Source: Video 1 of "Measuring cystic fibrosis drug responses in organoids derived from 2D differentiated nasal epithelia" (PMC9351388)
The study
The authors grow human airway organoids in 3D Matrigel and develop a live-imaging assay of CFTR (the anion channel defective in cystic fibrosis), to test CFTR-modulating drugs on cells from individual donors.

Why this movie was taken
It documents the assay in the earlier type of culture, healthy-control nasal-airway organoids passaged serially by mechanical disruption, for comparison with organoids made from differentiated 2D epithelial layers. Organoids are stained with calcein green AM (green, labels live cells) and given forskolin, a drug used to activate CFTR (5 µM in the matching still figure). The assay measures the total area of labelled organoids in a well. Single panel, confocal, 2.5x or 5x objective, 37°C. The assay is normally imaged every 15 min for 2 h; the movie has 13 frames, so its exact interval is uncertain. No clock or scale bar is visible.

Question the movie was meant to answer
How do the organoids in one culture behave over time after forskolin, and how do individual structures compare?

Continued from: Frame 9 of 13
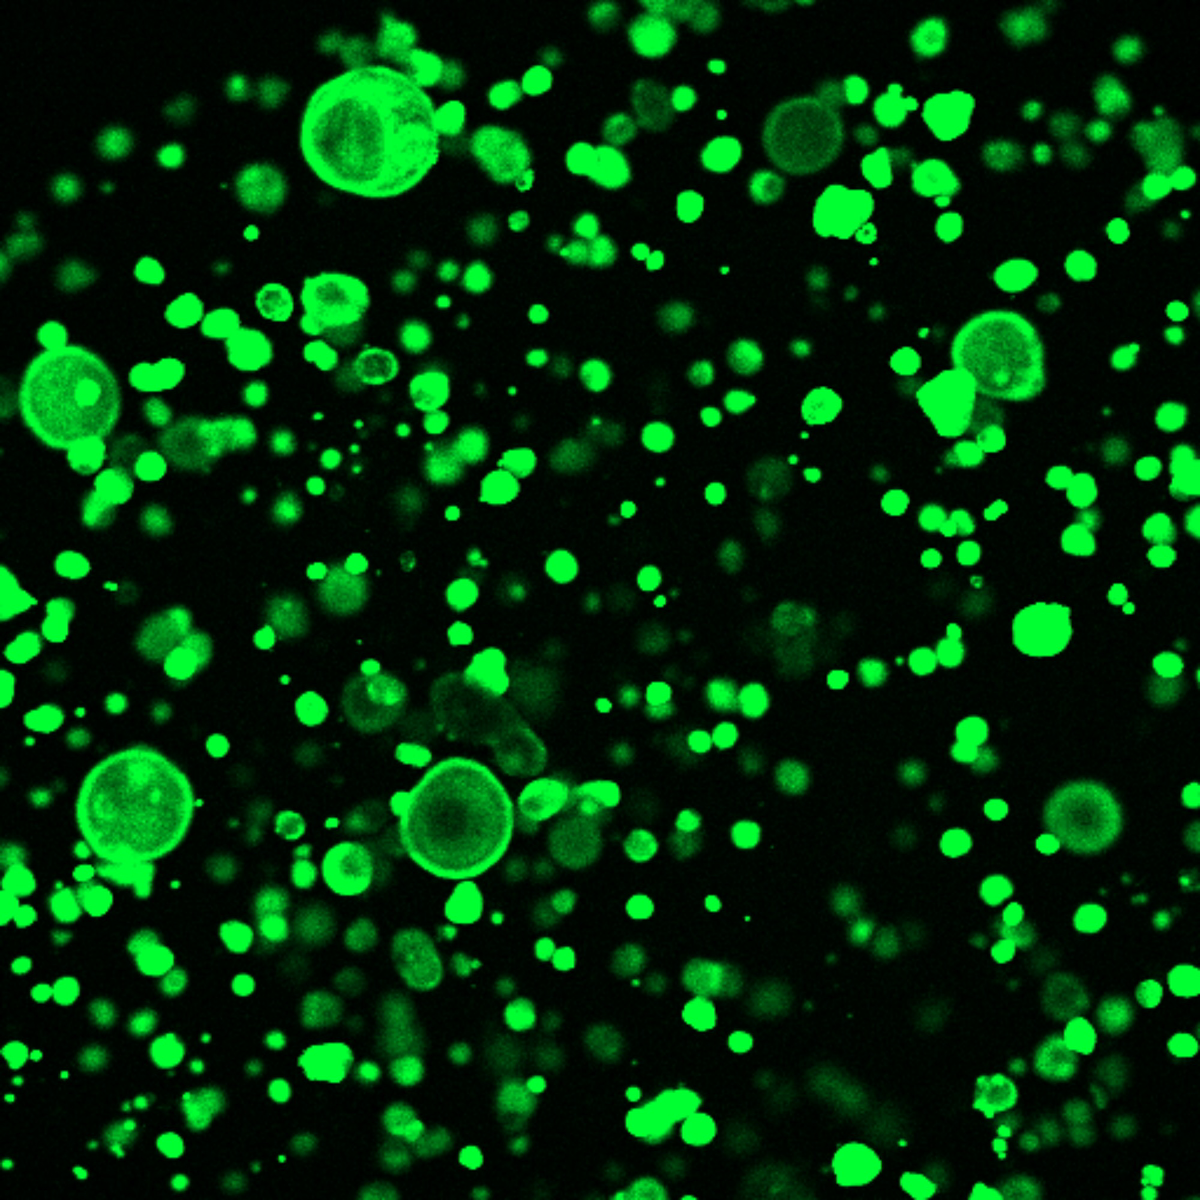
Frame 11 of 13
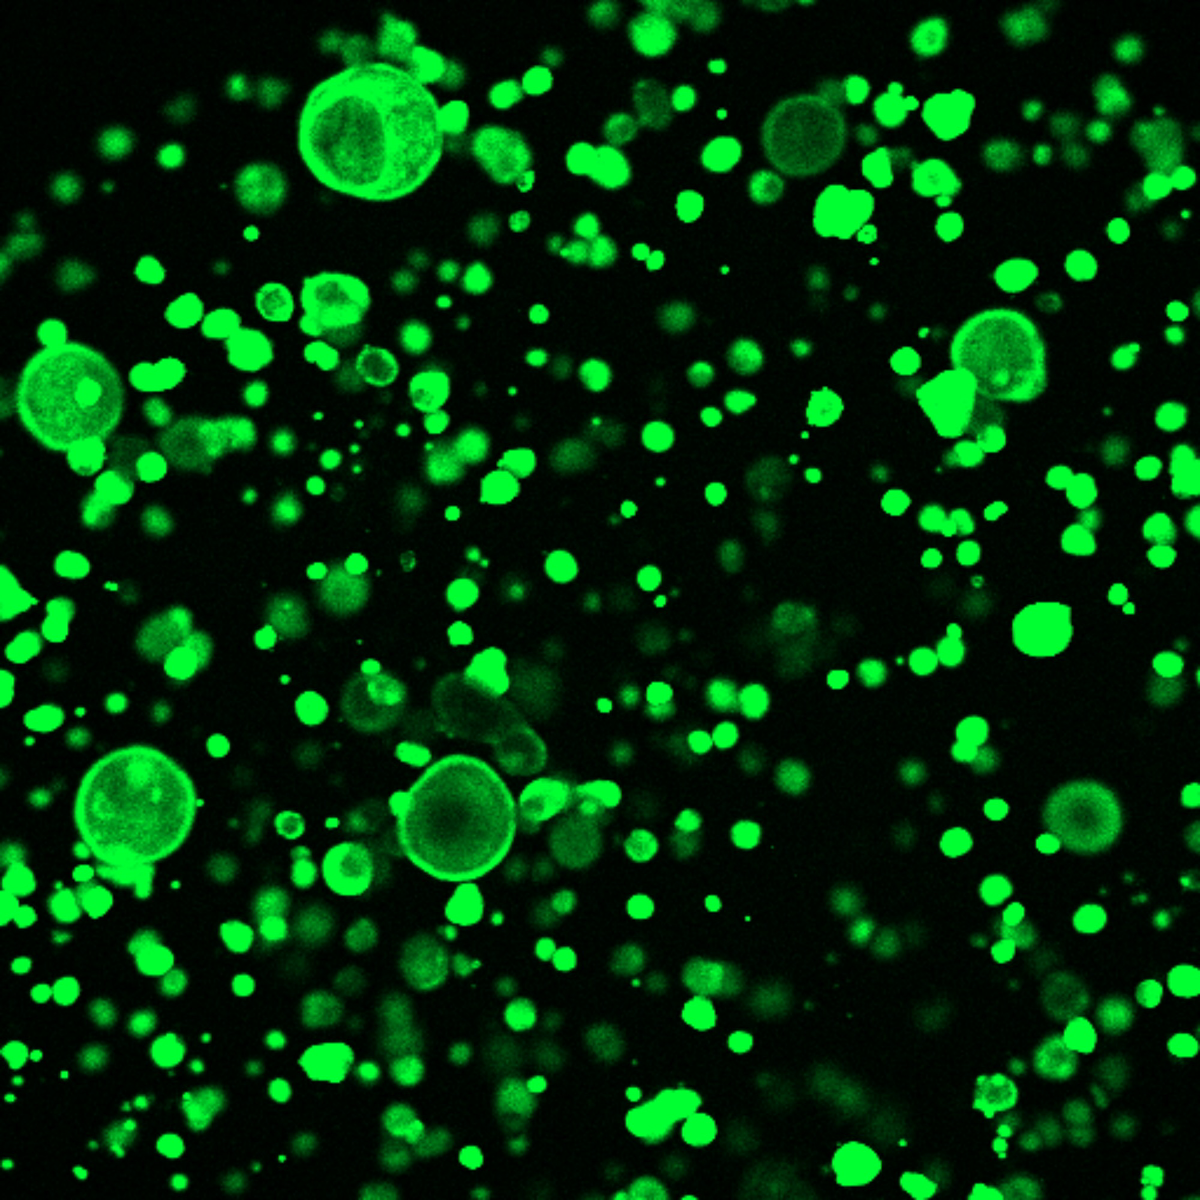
The responsive cysts are still taking on fluid at a pace close to the previous one. The left cyst widens by about 5–6% over these two intervals, and the top, upper-right, lower-left, central and right-hand ones by about 4–5%. For spheres that is roughly 12–17% more volume, and the absolute volume added by each cyst is about the same as in the two intervals before. Secretion therefore still exceeds leak and reabsorption, with no sign that rising wall tension or weaker cAMP signalling is closing the margin. The lower-right cyst stays put, and compact clusters still do not fill. The small ring that lost volume earlier continues to widen slowly.

The other small ring near the left cyst tilts without a further lasting loss of area, which leaves turning as a good explanation for its flattening, although partial deflation remains possible. The oval organoid below the central cyst shows a broad face with a dim centre and then becomes nearly round and dimmer, probably because it has turned end-on or tilted partly out of focus. A small cluster right of centre becomes jagged, through turning or contraction that one plane cannot tell apart.

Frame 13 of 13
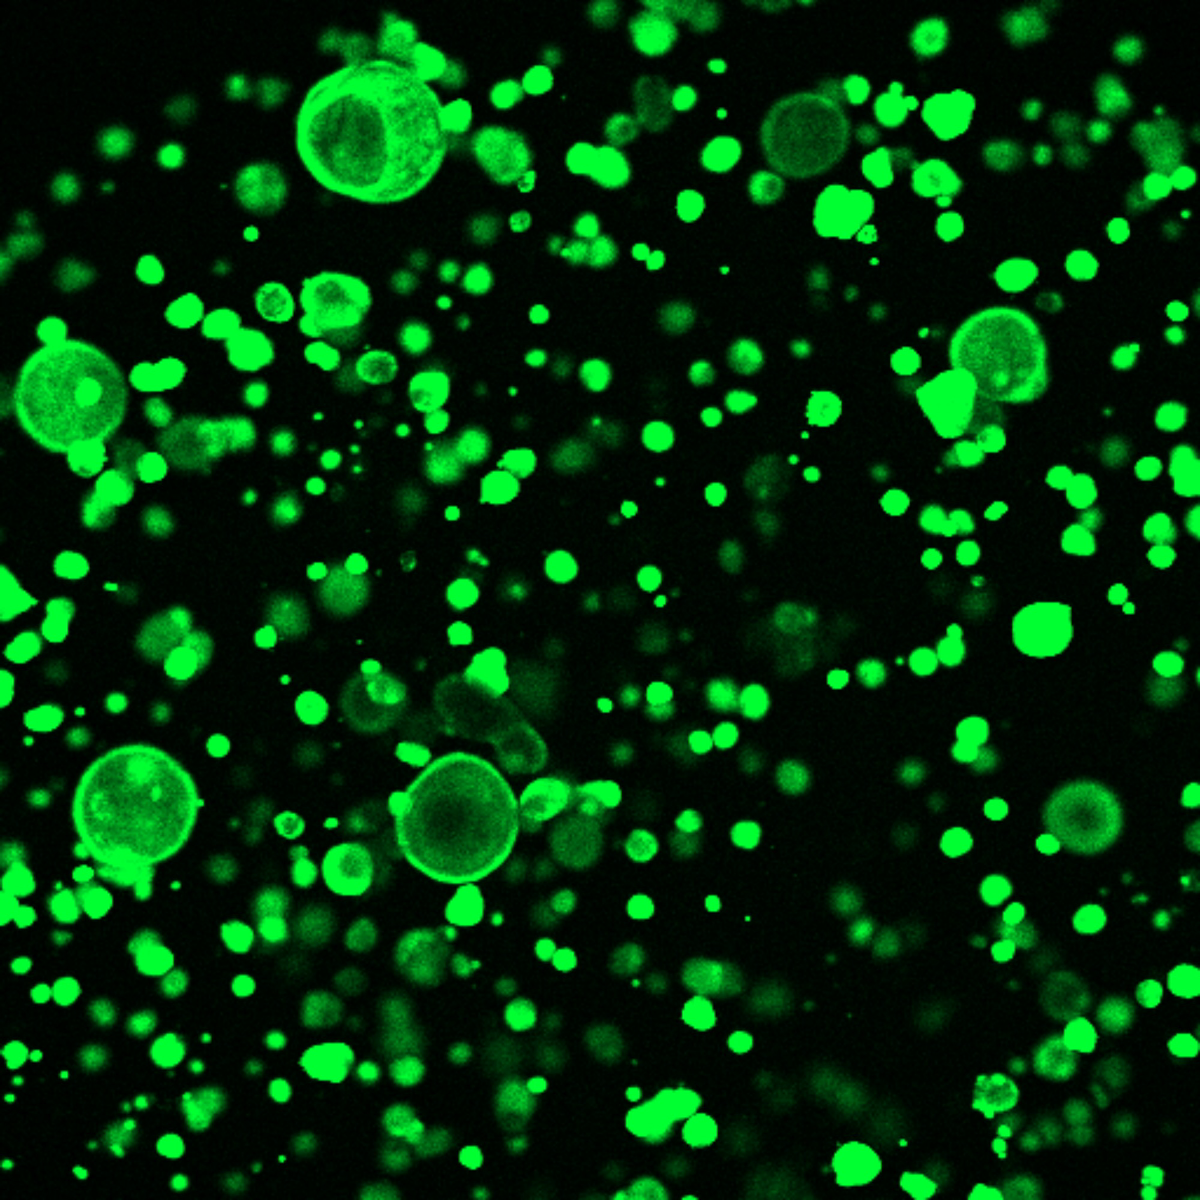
By the last frame the responsive cysts are still filling, with no plateau and no visible rupture of a large cyst. The left and upper-right cysts widen by another 4%, and the top, central, lower-left and right-hand ones by about 3–3.5%. The top, left and upper-right cysts end near 1.5 times their starting diameter (a little over threefold volume if spherical), the central and lower-left ones near 1.3 times (about double) and the right-hand one near 1.2 times.

Equal fluid per interval gives shrinking percentage gains in a growing cyst. The left, central and lower-left cysts add nearly constant volume once swelling is under way, so their secretion need not have weakened. The top cyst does add less than it did at its fastest; tension, reabsorption, leak or weaker signalling could each explain that.

The lower-right cyst and compact clusters remain unchanged in size, so the whole-well area mixes a few strong responders with many structures that do not swell; without controls, CFTR dependence remains inferred. The small ring to the right of the left cyst turns patchy and brighter and ends smaller and flatter, through turning, partial collapse or both. The oval organoid turns brighter and elongated, then rounded again, supporting continued rotation.

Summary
Healthy-donor airway organoids probably secrete fluid into sealed lumens. Forskolin raises cAMP and PKA opens CFTR; chloride and bicarbonate exit apically, sodium and water follow, and the cyst swells. The interval is uncertain, so times are frame numbers.

At frame 1, a few large cysts sat among many compact, calcein-bright clusters. The top, left and upper-right cysts had already widened by 3–5% at frame 2, were clearly swelling by frame 3, and kept filling to frame 13 without a plateau or visible rupture. They reached about 1.5 times their starting diameter, a little over threefold in volume if spherical. The central and lower-left cysts reached about 1.3 times, and the right-hand cyst about 1.2. The lower-right cyst and compact clusters hardly changed in size. The left, central and lower-left cysts added nearly constant volume once under way, so the data do not require CFTR activity to fade; the top cyst slowed by about a third from its fastest. Two small rings behaved differently: one lost about 10% of its diameter abruptly between frames 5 and 6 and slowly regrew, and the other widened by about 20% to frame 8, then flattened and shrank. The central cyst's wall thins slightly, consistent with its cells stretching.

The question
This movie partly answers it. Individual structures clearly differ: frames 1, 7 and 13 show strong, weak and absent swelling within one culture. Lumen-containing cysts supply nearly all the true expansion, including a few faint, out-of-focus ones, yet the lower-right cyst shows that a visible cavity is not sufficient. Compact clusters contribute bright area but little growth, so whole-well area should understate the strongest cysts' responses. The calcein signal itself also rises by about a quarter by frame 8, and a fixed brightness cut-off would count some of that as area: total labelled area rises by about 20%, and the six swelling cysts supply only about 40% of it. The companion movie of organoids from differentiated 2D layers is far more uniform, with nearly all isolated structures that could be followed reaching 1.2–1.8 times their starting diameter. Neither movie shows that swelling requires forskolin or CFTR, because there is no vehicle or inhibitor control; in a published run of this assay, unstimulated wells also gained a few percent in area (PMC10511861). The movie also cannot separate CFTR amount from leakiness, stiffness or missing lumens.

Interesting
1. The oval organoid below the central cyst repeatedly changes orientation (frames 1–13). Outward-facing cilia or collectively crawling cells could rotate it; if cilia face out, CFTR may too, and secretion would not fill its lumen. Highly ciliated fragments are reported to form inside-out organoids (PMC10511861). I am fairly sure it turns, but unsure why. Fast imaging plus acetylated-tubulin and CFTR staining would test this.

2. The top cyst reveals a dim oval compartment beside a brighter, mottled region (frames 7–13), and a small bud on its flank merges into the outline by frame 11. It may be two fused cysts with a partition, or a curved wall seen obliquely. My confidence in any partition is low to moderate. Z-stacks with actin and ZO-1 staining would distinguish these.

3. The lower-right cyst has an apparent lumen and stays calcein-positive, yet keeps its size while others swell. Low CFTR, leaky junctions or a stiff wall could explain this. The lack of swelling is clear, the cause unknown. Dextran leakage, CFTR staining and puncture-recoil tests on the same cyst would help.

4. One small ring shrinks suddenly and brightens (frames 5–6), then slowly widens again. Osmotically inflated Hydra spheroids rupture and deflate in cycles (PMC8664257), and a leak that reseals could do the same here, but turning or contraction is possible. My confidence in a leak is moderate. Faster z-stacks with a fluorescent dextran outside would test it.

